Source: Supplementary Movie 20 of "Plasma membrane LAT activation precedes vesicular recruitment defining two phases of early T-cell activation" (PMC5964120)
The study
The authors film Jurkat T cells activated on coverslips coated with stimulatory antibody to the T-cell receptor complex, and ask how signalling microclusters at the cell surface relate to intracellular vesicles.

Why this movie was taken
It illustrates the object-based analysis of TIRF-SIM recordings begun 5 min after initial stimulation. Cells express ZAP-70-apple (marks sites of receptor signalling) and tagged VAMP7 (a vesicle SNARE; emerald tag in the main text, Halo in one supplementary legend). This is a computer rendering, not raw fluorescence: a zoomed-in region in which intensity thresholding turned microclusters into green objects and vesicles into red ones. Vesicles were tracked over time; lines are tracks, and a printed label such as 'Track 213' is a track number. The software tags a vesicle as colocalized when it touches a microcluster; the paper does not explain the paler green or pink shading of some objects. Single panel; frame interval and grid spacing are not given.

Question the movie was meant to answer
How do individual tracked vesicles move relative to the microclusters, and for how much of their time are the two in contact?

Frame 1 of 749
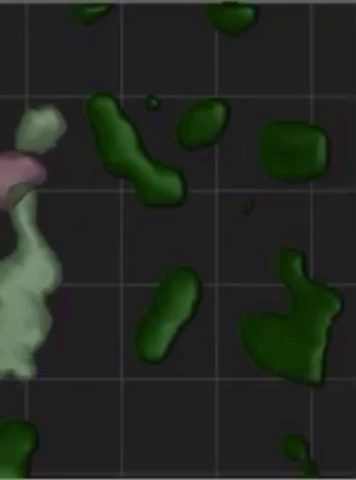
The contact face of a Jurkat T cell is in sustained antigen-receptor signalling, about five minutes or more after it met the stimulatory antibody. In T cells generally, Lck phosphorylates the engaged receptor's ITAMs, ZAP-70 docks there, and it phosphorylates the adaptor LAT, which assembles downstream effectors into microclusters. Part of the cell's LAT also resides on intracellular vesicles, and VAMP7 is a SNARE that can drive vesicle fusion with target membranes. How such vesicles relate to microclusters has been debated: they might fuse and deliver LAT, signal while docked, or merely pass by. The recording follows vesicle position and contact, so it can show visits and dwell times but not, alone, cargo transfer or fusion.

At this moment ZAP-70 is concentrated in about a dozen separate patches, so receptor signalling is still spatially partitioned. Some patches are compact and others elongated or lobed, perhaps neighbouring clusters joined by thresholding. Most have no VAMP7 vesicle beside them. The one visible vesicle sits between two paler ZAP-70 patches and overlaps the tip of the larger one, which suggests contact within the thin TIRF layer. The paler shading probably marks this association, but that is a guess. With no track drawn yet, its direction and dwell time are unknown.

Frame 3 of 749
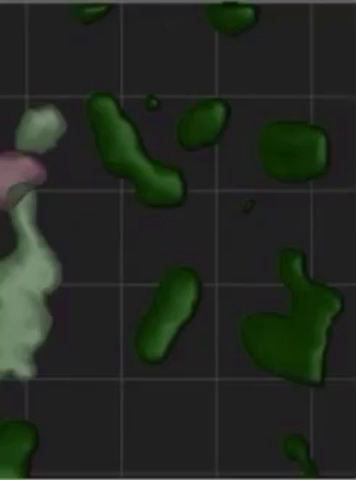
Neither the ZAP-70 microclusters nor the VAMP7 vesicle has visibly changed: every patch keeps its outline, and the vesicle still overlaps the tip of the larger neighbouring patch. This adds no evidence of docking. The outlines match so closely, even in the smallest patches near the detection threshold, that both movie frames probably render the same recorded time point, so the unchanged contact should not be counted as dwell time. Whether the vesicle is held at the signalling site or only passing it will show once the objects begin to move.

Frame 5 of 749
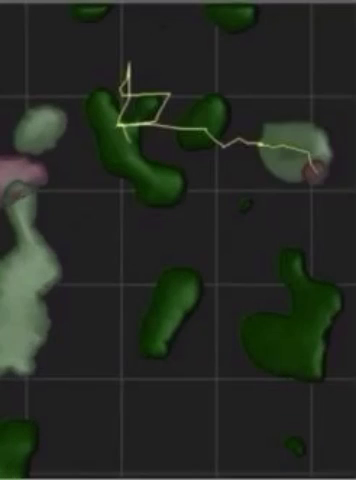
A second VAMP7 vesicle has become detectable at the edge of a ZAP-70 microcluster that had no vesicle beside it before. It was not seen approaching sideways, so it probably came down from deeper cytoplasm into the thin TIRF layer, although brightening past threshold or a fast lateral arrival would look the same. The touched microcluster turned pale as the vesicle appeared, which strengthens the earlier guess that paler shading marks association.

The vesicle's track crosses this microcluster, passes over a second and doubles back around the elongated one. Because no vesicle was visible along that route before, the line probably shows where it will go. If so, this vesicle will travel between signalling sites, perhaps along microtubules, which are not labelled here.

The large microclusters stay in place, while small ones near threshold change shape and one speck now joins the elongated patch. The first vesicle remains in contact, now apparently at a new time point.

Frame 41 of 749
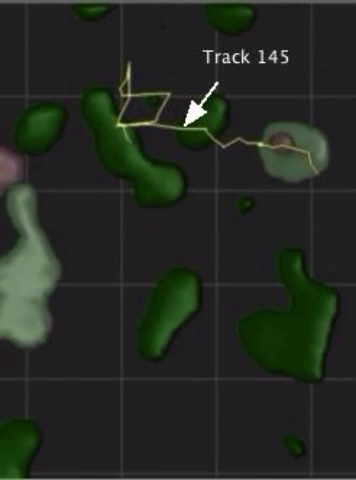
The VAMP7 vesicle on Track 145 is sliding beneath a ZAP-70 microcluster that stays in place, and so far it has not left it. It shifts little from the edge at first, then crosses to the opposite side, with its largest step late in the interval. This follows the drawn line, confirming that the line shows its future path. The patch stays pale throughout, so contact persists while the vesicle moves. That argues against rigid docking at one spot. Probably the vesicle is carried by a motor along a microtubule passing just under the signalling site, though loose tethering or confined diffusion could also fit. It remains a distinct object, with no sign of fusion.

The first vesicle withdraws from its two neighbouring patches, and the smaller one loses its pale shading as a gap opens, further support that paleness marks contact. That patch persists after separation, so ZAP-70 clustering there does not immediately depend on the vesicle. The larger patch stays pale, perhaps through contact at its tip or outside this region.

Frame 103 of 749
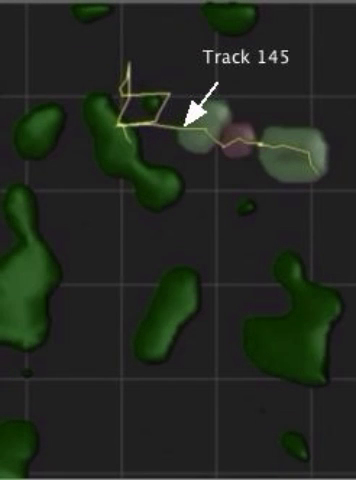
The VAMP7 vesicle on Track 145 is passing from one ZAP-70 microcluster to the next. It first vanishes and its patch briefly loses the pale shading, so the visit is interrupted, probably by the vesicle moving deeper in the cell or dimming below threshold. The patch pales again before the vesicle reappears at its edge, perhaps because the patch hides it in this rendering. The vesicle lingers there, then steps into the gap, and the neighbouring patch turns pale as the vesicle reaches it while the first stays pale. It seems to bridge both sites.

This stop-and-go transfer fits intermittent motor transport with loose tethering, though diffusion remains possible. The vesicle survives the visit, so complete fusion is unlikely.

The other vesicle takes the full, unpaled shade just as the large patch darkens, then touches it once more before slipping out past the edge of this region. This strongly supports shading as a contact tag, and the patch persists without it.

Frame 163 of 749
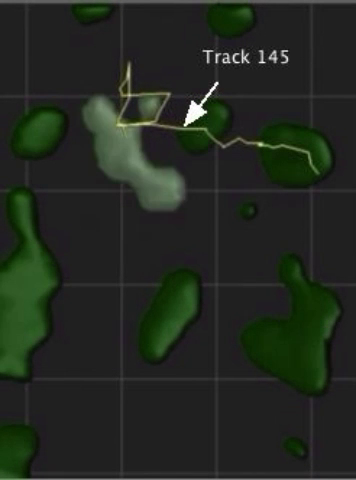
The VAMP7 vesicle on Track 145 completes its transfer to the second ZAP-70 microcluster, lingers, and then apparently leaves abruptly. The first patch loses its contact shading early, so the bridge between the two was brief. The vesicle hovers at the second patch's edge, then moves inward while its thresholded outline shrinks, probably because it dims or rises out of the thin TIRF layer. Partial fusion could look similar.

By the end, the second patch has darkened while the elongated patch and the small one beside it have paled together, although no vesicle is distinguishable there. Contact with both suggests the vesicle made the long, straight step drawn in the track. A slow dwell followed by a rapid jump fits intermittent motor transport, but the software may instead have linked a different vesicle across the gap.

Both visited microclusters remain much the same size, so these visits neither visibly disperse nor enlarge ZAP-70 clusters.

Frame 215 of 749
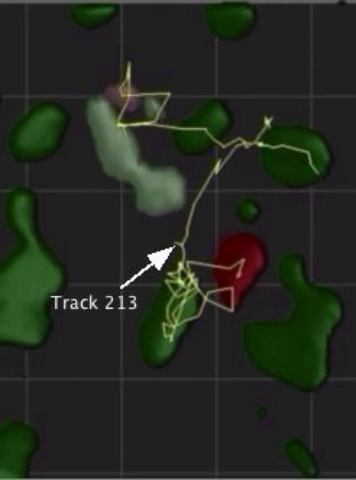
The VAMP7 vesicle on Track 145 stays with the ZAP-70 microclusters it reached and circles locally instead of travelling on. It is briefly detectable as a speck on the elongated patch, which supports the proposed long step, though a linking error remains possible. After dropping out again, it reappears larger between the small and second patches, and the second pales once more. It then rounds the small patch and steps to the elongated patch's tip. Dimming and recovery suggest shifts in depth rather than complete fusion. The looping fits loose tethering or switching between microtubules, though confined diffusion is possible.

The elongated and second patches briefly join, then separate with their former outlines, so this is probably threshold crossing, not lasting cluster fusion. A speck in another large patch coincides with equally brief paling.

A new, unpaled vesicle, Track 213, has appeared between two microclusters without touching either. Its drawn path tangles over the neighbouring patch and includes a long run, predicting prolonged local dwelling and directed transport.

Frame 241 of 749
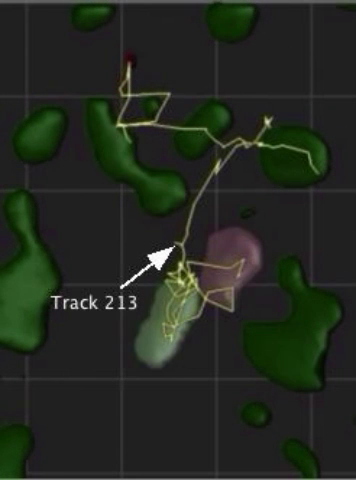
The Track 213 VAMP7 vesicle begins making brief, alternating contacts with ZAP-70 microclusters while staying almost in place. It wobbles toward the oval patch and both pale, then shifts to the small patch on its other side as the oval darkens, then touches the oval again. The first two contacts each last a single recorded time point, so they are touches rather than stable docking, probably by a loosely tethered vesicle; the third has only just begun. Slight changes in outline at threshold could also toggle the contact tag.

Around the elongated patch two vesicles are visible at once, one on the patch and one off its tip, so my account of a single vesicle looping there may merge two, or one may have divided. The patch then darkens, and a dim speck sits at the top of the spike in Track 145's line. The line doubles back there, so the vesicle has probably moved off the patch only to turn round.

Elsewhere a ZAP-70 speck grows into a small microcluster with no vesicle detectable beside it, so local ZAP-70 clustering does not visibly require vesicle contact.

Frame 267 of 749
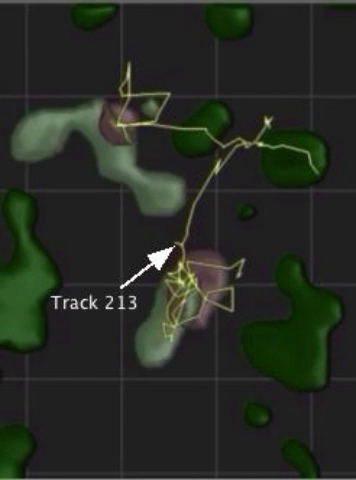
The VAMP7 vesicle on Track 145 returns to the ZAP-70 microclusters it had just left, as the doubled line at its turning point predicted. The vesicle first touches the small patch, then shifts to the elongated one as the small patch darkens, and finally touches both. It also enlarges, probably by sinking back into the TIRF layer. Such revisiting fits loose local tethering or reversals along a microtubule, though relinking to another vesicle is possible.

The elongated patch now joins its oval neighbour, and both are tagged although the vesicle touches only one end. Contact tags therefore apply to whole thresholded objects, and merging can overstate the area of association.

The Track 213 vesicle has moved from alternating touches to sustained contact: it slides around and over the tip of one oval patch, which stays pale throughout. Because it shifts and changes shape while touching, a flexible tether or confined movement seems likelier than rigid docking.

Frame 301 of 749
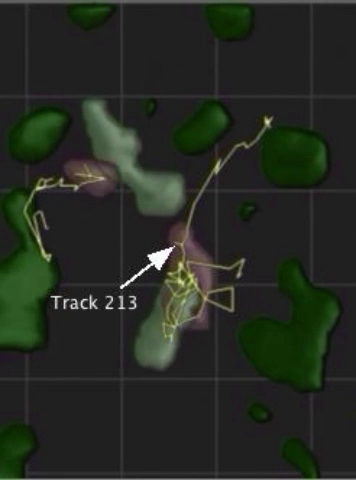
The VAMP7 vesicle on Track 145 ends its long local visit, and another takes its place on the same ZAP-70 microcluster. The first slides along the elongated patch's inner side, pauses, shrinks to a speck and disappears as its track is withdrawn. Rising out of the TIRF layer is likeliest; fusion cannot be excluded. A vesicle with a new track then appears abruptly on the opposite side. The patch stays pale, so its contact tag spans apparently different vesicles and overstates any single dwell. The software may, however, have split one vesicle's path.

The elongated patch has separated from its oval neighbour, which darkens at once, so their joining was probably a threshold effect.

The Track 213 vesicle keeps its contact but reshapes, spreading along the patch and then extending a lobe toward the start of its long drawn run. This could be a tubule pulled by a motor, or a second vesicle overlapping it; it has not yet departed.

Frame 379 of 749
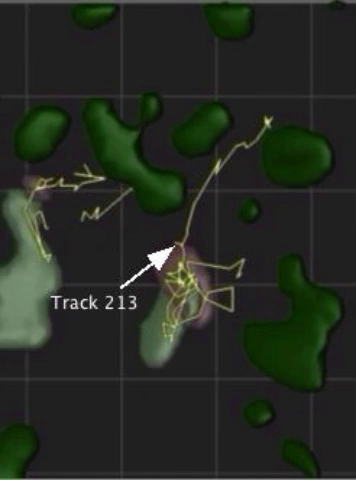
The newer VAMP7 vesicle hands over from one ZAP-70 microcluster to another, flickering in and out of view on the way. It first stretches thin and touches the elongated patch and its oval neighbour together, and both pale. It disappears for one recorded time point, returns round and unpaled in the gap, and there alternates between speck and full size while creeping along its track. It disappears again, then emerges at the tip of a large patch, which pales throughout. Repeated loss and recovery suggest it bobs in depth within the TIRF layer while crossing. Slow, halting travel along a defined path fits intermittent motor transport, though biased diffusion is possible.

The Track 213 vesicle keeps touching its oval patch while a lobe reaches the elongated patch, which pales for two time points; the lobe lets go and then retracts. A motor-pulled tubule that recoiled would explain it, as would a second vesicle passing alongside.

The elongated patch pales once more, after that lobe has withdrawn, just as a new track begins at its edge. A vesicle too faint to distinguish probably touches it there. The patch then darkens and persists.

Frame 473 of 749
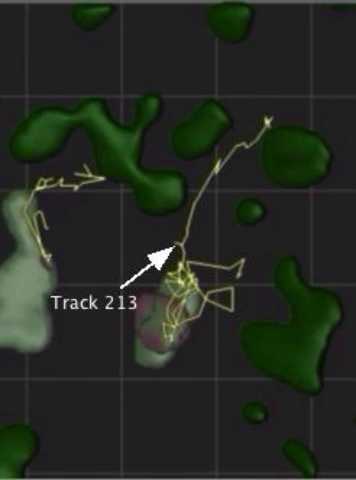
The Track 213 VAMP7 vesicle explores its ZAP-70 microcluster from one end to the other without letting go. It shifts across the upper half, swells briefly at the top, then moves down one side to settle over the lower half, away from the start of its long drawn run. The patch stays pale throughout, so long contact coexists with mobility, as expected for a flexible tether or local back-and-forth transport. Its changing outline could also be several unresolved vesicles, and no lasting fusion is evident.

The newer vesicle's contact with the large patch breaks: the vesicle shrinks and vanishes, and the patch is dark for four recorded time points. The patch is then pale for another four before a speck emerges at its flank, at the track's lower turning point. It probably rose out of the TIRF layer and returned farther along, though relinking is possible.

Elsewhere, a dim speck on the short zigzag track fades while nearby patches stay dark, so not every tracked vesicle position involves contact. The elongated patch joins and separates from its neighbour repeatedly, again threshold crossing.

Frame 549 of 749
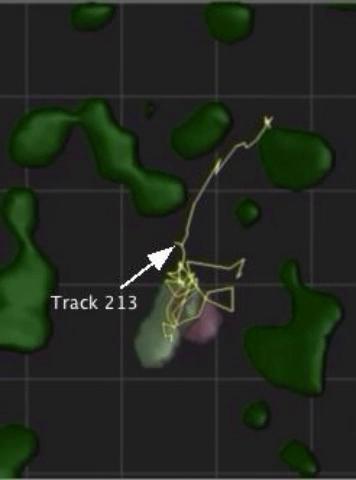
The Track 213 VAMP7 vesicle works its way to the flank of its ZAP-70 microcluster while still touching it. It spreads along both sides of the lower half, draws back toward the upper half, then bulges outward on the side facing its triangular track loop. By the end most of it lies beside the patch, which stays pale. Partial detachment on a flexible tether, or the start of a short motor-driven excursion, would fit; two unresolved vesicles swapping prominence could look similar.

The newer vesicle ends its visit to the large microcluster. The patch stays pale while a vesicle is scarcely distinguishable, then darkens. A dim speck appears just off its edge, at the track's hooked end, and vanishes as the track is withdrawn, probably by rising out of the TIRF layer. The microcluster persists.

On the elongated patch, a ZAP-70 side lobe pinches almost free, briefly rejoins, then detaches and shrinks to a speck with no vesicle contact visible, so local ZAP-70 loss, like its growth, can occur without a detectable visit.

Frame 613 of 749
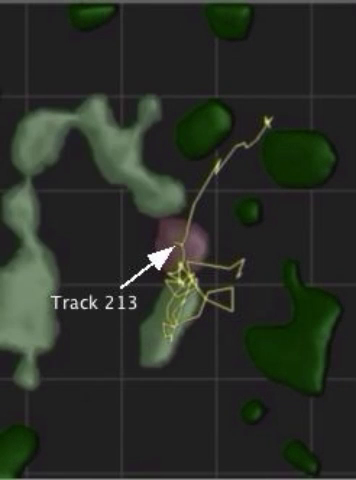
The Track 213 VAMP7 vesicle fully detaches from its ZAP-70 microcluster for the first time in this long visit, then quickly returns and shifts to the start of its long drawn run. It moves up the flank, stretches outward, then rounds up at the triangular track loop, where both vesicle and patch lose their contact shading. One time point later a much smaller remnant touches the flank and the patch pales again. The vesicle is next spread out at the patch's upper end, a shift of about 0.2 µm, and then rounds up in the gap before the elongated patch. Complete separation makes one unbroken tether less likely; reversible motor-driven excursions with re-engagement fit better, though diffusion or relinking remains possible.

The elongated, oval and large neighbouring patches join, and by the end all pale together. The vesicle is at the elongated patch's tip, so its one local contact probably tags the whole chain, although a faint bump on the large patch's flank could be another vesicle.

Near the large patch, another vesicle briefly appears as a speck on a short V-shaped track, after the patch had paled and darkened again, suggesting a fleeting visit.

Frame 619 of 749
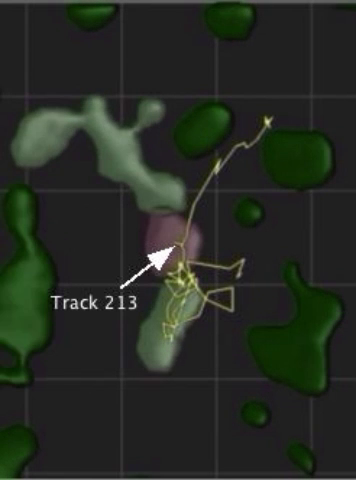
The Track 213 VAMP7 vesicle stays in the gap between two ZAP-70 microclusters and appears to contact both. It shifts slightly sideways along the elongated patch's tip, keeps its contact shading and has not started its long run. Both the lower patch and the elongated patch stay pale, so the vesicle may be held between two sites by loose tethers, or paused before transport. Only one new recorded time point is apparent, so this says little about dwell time.

The large patch and the small patch above it separate from the oval and darken together, while the oval, still joined to the elongated patch, stays pale. This fits a tag that spreads through joined outlines and is lost when a thin bridge falls below threshold. The faint vesicle-like bump on the large patch's flank also disappears, however, so a second brief contact may have contributed to the tag there.

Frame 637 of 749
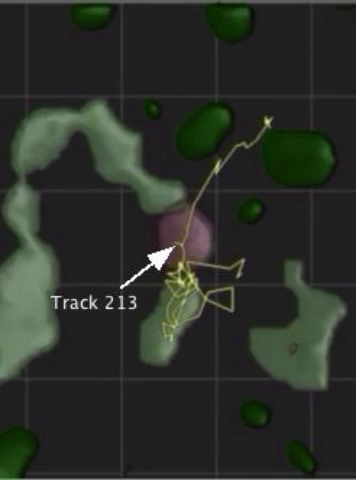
The Track 213 VAMP7 vesicle remains between the lower and elongated ZAP-70 microclusters, edging in two small steps toward the side where its long run begins. Both neighbours stay pale, so it keeps contact while rounding up and shifting. This fits a paused vesicle on a loose tether, or slow motor movement before departure, but such small steps could also be diffusion.

A ZAP-70 side lobe separates from the elongated patch and darkens at once. Later, the large patch and the small one above it rejoin the oval through a thin bridge, and all pale, this time with no vesicle visible beside the large patch. That supports one contact tagging the whole chain, although a hidden vesicle remains possible.

The branched patch also pales, without joining the chain, as a tiny VAMP7 speck becomes detectable within its outline. It probably dropped into the TIRF layer there, or brightened past threshold; whether it docks is unknown.

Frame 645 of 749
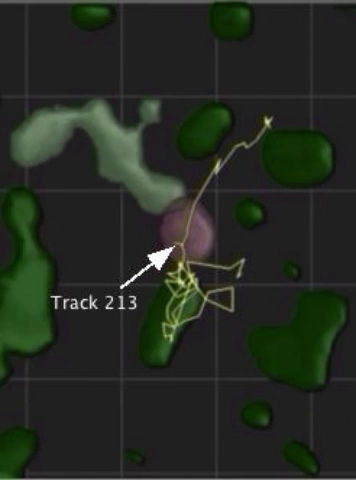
The Track 213 VAMP7 vesicle has let go of the lower ZAP-70 microcluster, where it dwelt so long, and now touches only the elongated one. It makes one small step toward its long run; the lower patch darkens while the vesicle and elongated patch keep their contact shading. The handover therefore passed through a stage of touching both sites. A loose tether releasing, or a motor beginning to pull, would fit, but a step this small could also be diffusion. The lower microcluster persists without the vesicle.

The large patch and the small one above it again separate from the oval and darken together, while a side lobe rejoins the elongated patch and pales. With no second vesicle visible, both changes support one contact tagging everything joined to it.

On the branched patch, the VAMP7 speck disappears and the shading goes with it, so that visit was brief rather than stable docking. The vesicle probably rose out of the TIRF layer or dimmed below threshold, though fusion cannot be excluded. The patch's arm shrinks to a separate speck.

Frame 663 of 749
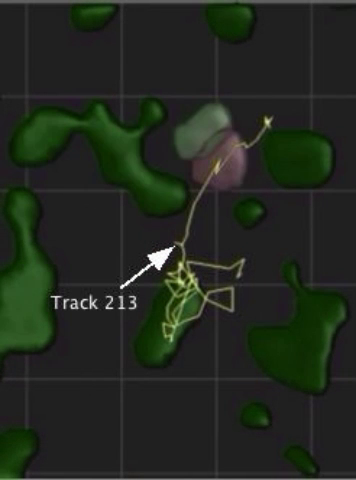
The Track 213 VAMP7 vesicle leaves the elongated ZAP-70 microcluster and starts its long run, reaching a new signalling site. It first stretches along the drawn path, with a lobe pointing forward while its side still touches the patch tip, then steps about 0.24 µm, roughly its own width, and rounds up against the next microcluster, the second one Track 145 visited. A motor pulling it along a microtubule against a residual tether would explain stretching before release. The step follows the long axis of the path, which suits transport, but it is no larger than the vesicle's earlier jump back to the oval patch, so step size alone does not exclude diffusion. Movement during SIM acquisition could also distort its outline.

The new microcluster pales as the elongated patch, its side lobe and the joined oval all darken, strong support for this one vesicle having tagged that whole chain. The abandoned patches persist. The vesicle now sits at a kink in its track, which predicts a pause here.

The branched patch regains its detached arm with no vesicle visible, probably another threshold crossing.

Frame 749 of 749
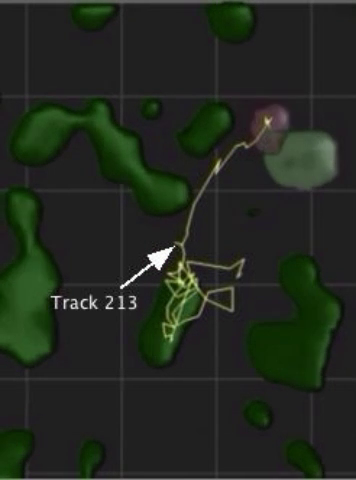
The Track 213 VAMP7 vesicle pauses, then passes from one ZAP-70 microcluster to the next without a visible gap in contact. At the kink it stays almost still and briefly touches the elongated patch again, so its release there was not yet complete. The joined oval has separated by then and stays dark, as the whole-object tag predicts. The vesicle then stretches along its track to bridge the microcluster it had reached and the next one, and both are pale for five recorded time points. It creeps onward until the first darkens, and ends smaller and rounder against the second. Track 145 visited these same two sites in the opposite order.

Pause, stretching and release along one path fit intermittent motor transport between weak attachments, though neither motor nor tether is visible. Final shrinkage may mean rising within the TIRF layer or losing membrane; the vesicle persists, so complete fusion has not occurred.

The abandoned microclusters persist. A small one that Track 213 had touched once, much earlier, fades to a speck, and another appears near the edge of the region without a vesicle. Vesicles here visit signalling sites serially, for variable times; whether they deliver cargo remains unresolved.

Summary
At the T cell's activated contact face, ZAP-70 marks receptor signalling sites that stay largely in place while VAMP7 vesicles move among them. In the first vesicle's case (frames 1–103), contact broke, resumed briefly and ended. Track 145 (frames 5–301) slid beneath one microcluster, bridged to a second, then apparently jumped to the elongated one and looped there with dropouts. A newer vesicle then crossed to a large microcluster, flickering in and out of view (301–549). Track 213 appeared untouched (215), made alternating touches (223–241), and roamed over one microcluster (241–569). It detached for one time point and returned (577–613), touched two sites (613–637), released the first (645), then passed through Track 145's first two sites in reverse order (663–749). Separate vesicles can therefore use the same sites and connect them in either direction.

Long local wandering followed by directed travel fits motor transport on microtubules interrupted by weak, reversible attachment, but neither is labelled here, and single steps are small enough for diffusion too. Other work reports such vesicles moving between microclusters on microtubules, with slower motion and longer contacts at microclusters (PMC7870797). Dropouts are probably depth changes, though fusion remains possible. Visited microclusters persisted for long after most departures. Whether vesicles deliver LAT or other cargo cannot be told.

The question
Partly answered. Vesicles visit microclusters serially, staying mobile during contact and sometimes bridging neighbours. The movie holds 88 recorded time points. Track 213 is tagged as touching a microcluster at 61 of its 63, including 39 in a row on one patch. Track 145 is tagged at all but two or three of 34, three of them with no vesicle visible. The newer vesicle's microclusters are tagged for about half of its 29, mostly with no distinct vesicle. Contact thus ranges from single touches to a long residence.

The region matches part of the study's clocked TIRF-SIM recording (Supplementary Movie 16), turned upside down. That puts one time point at roughly 1.5 s, the whole sequence near 2 min, Track 213's long residence near 1 min, and the field at about 1.6 µm across. There the larger patches are groups of separate spots, so thresholding joins neighbouring microclusters. The whole-object tag can then mark distant joined patches, and vesicles may be relinked. These few selected tracks may not be typical.

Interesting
1. The Track 213 vesicle stretches along its path before releasing a microcluster (645–663) and bridges neighbours (613–637, 681–722). Motor pull against a flexible tether could explain this. Moderately sure of the stretching, less of the cause, since motion during SIM acquisition distorts shape. Test: label microtubules, image faster, and use nocodazole or motor inhibition.

2. Small ZAP-70 patches grow or fade without a vesicle detectable at the time (215–241, 473–549, 663–749), and visited ones mostly persist after departure. Local ZAP-70 clustering may not need continuous vesicle contact. Moderately sure; thresholding and vesicles above the TIRF layer could mislead. Test: deplete VAMP7 and measure microcluster lifetimes from raw intensity, with volumetric imaging of vesicles.

3. Vesicles shrink or vanish near microclusters and sometimes reappear (41–103, 155–215, 309–473). Shuttling in depth seems likelier than complete fusion where they return, but relinking is possible, so confidence is low to moderate. Test: pHluorin-tagged VAMP7 to detect fusion, plus multi-angle TIRF for depth.

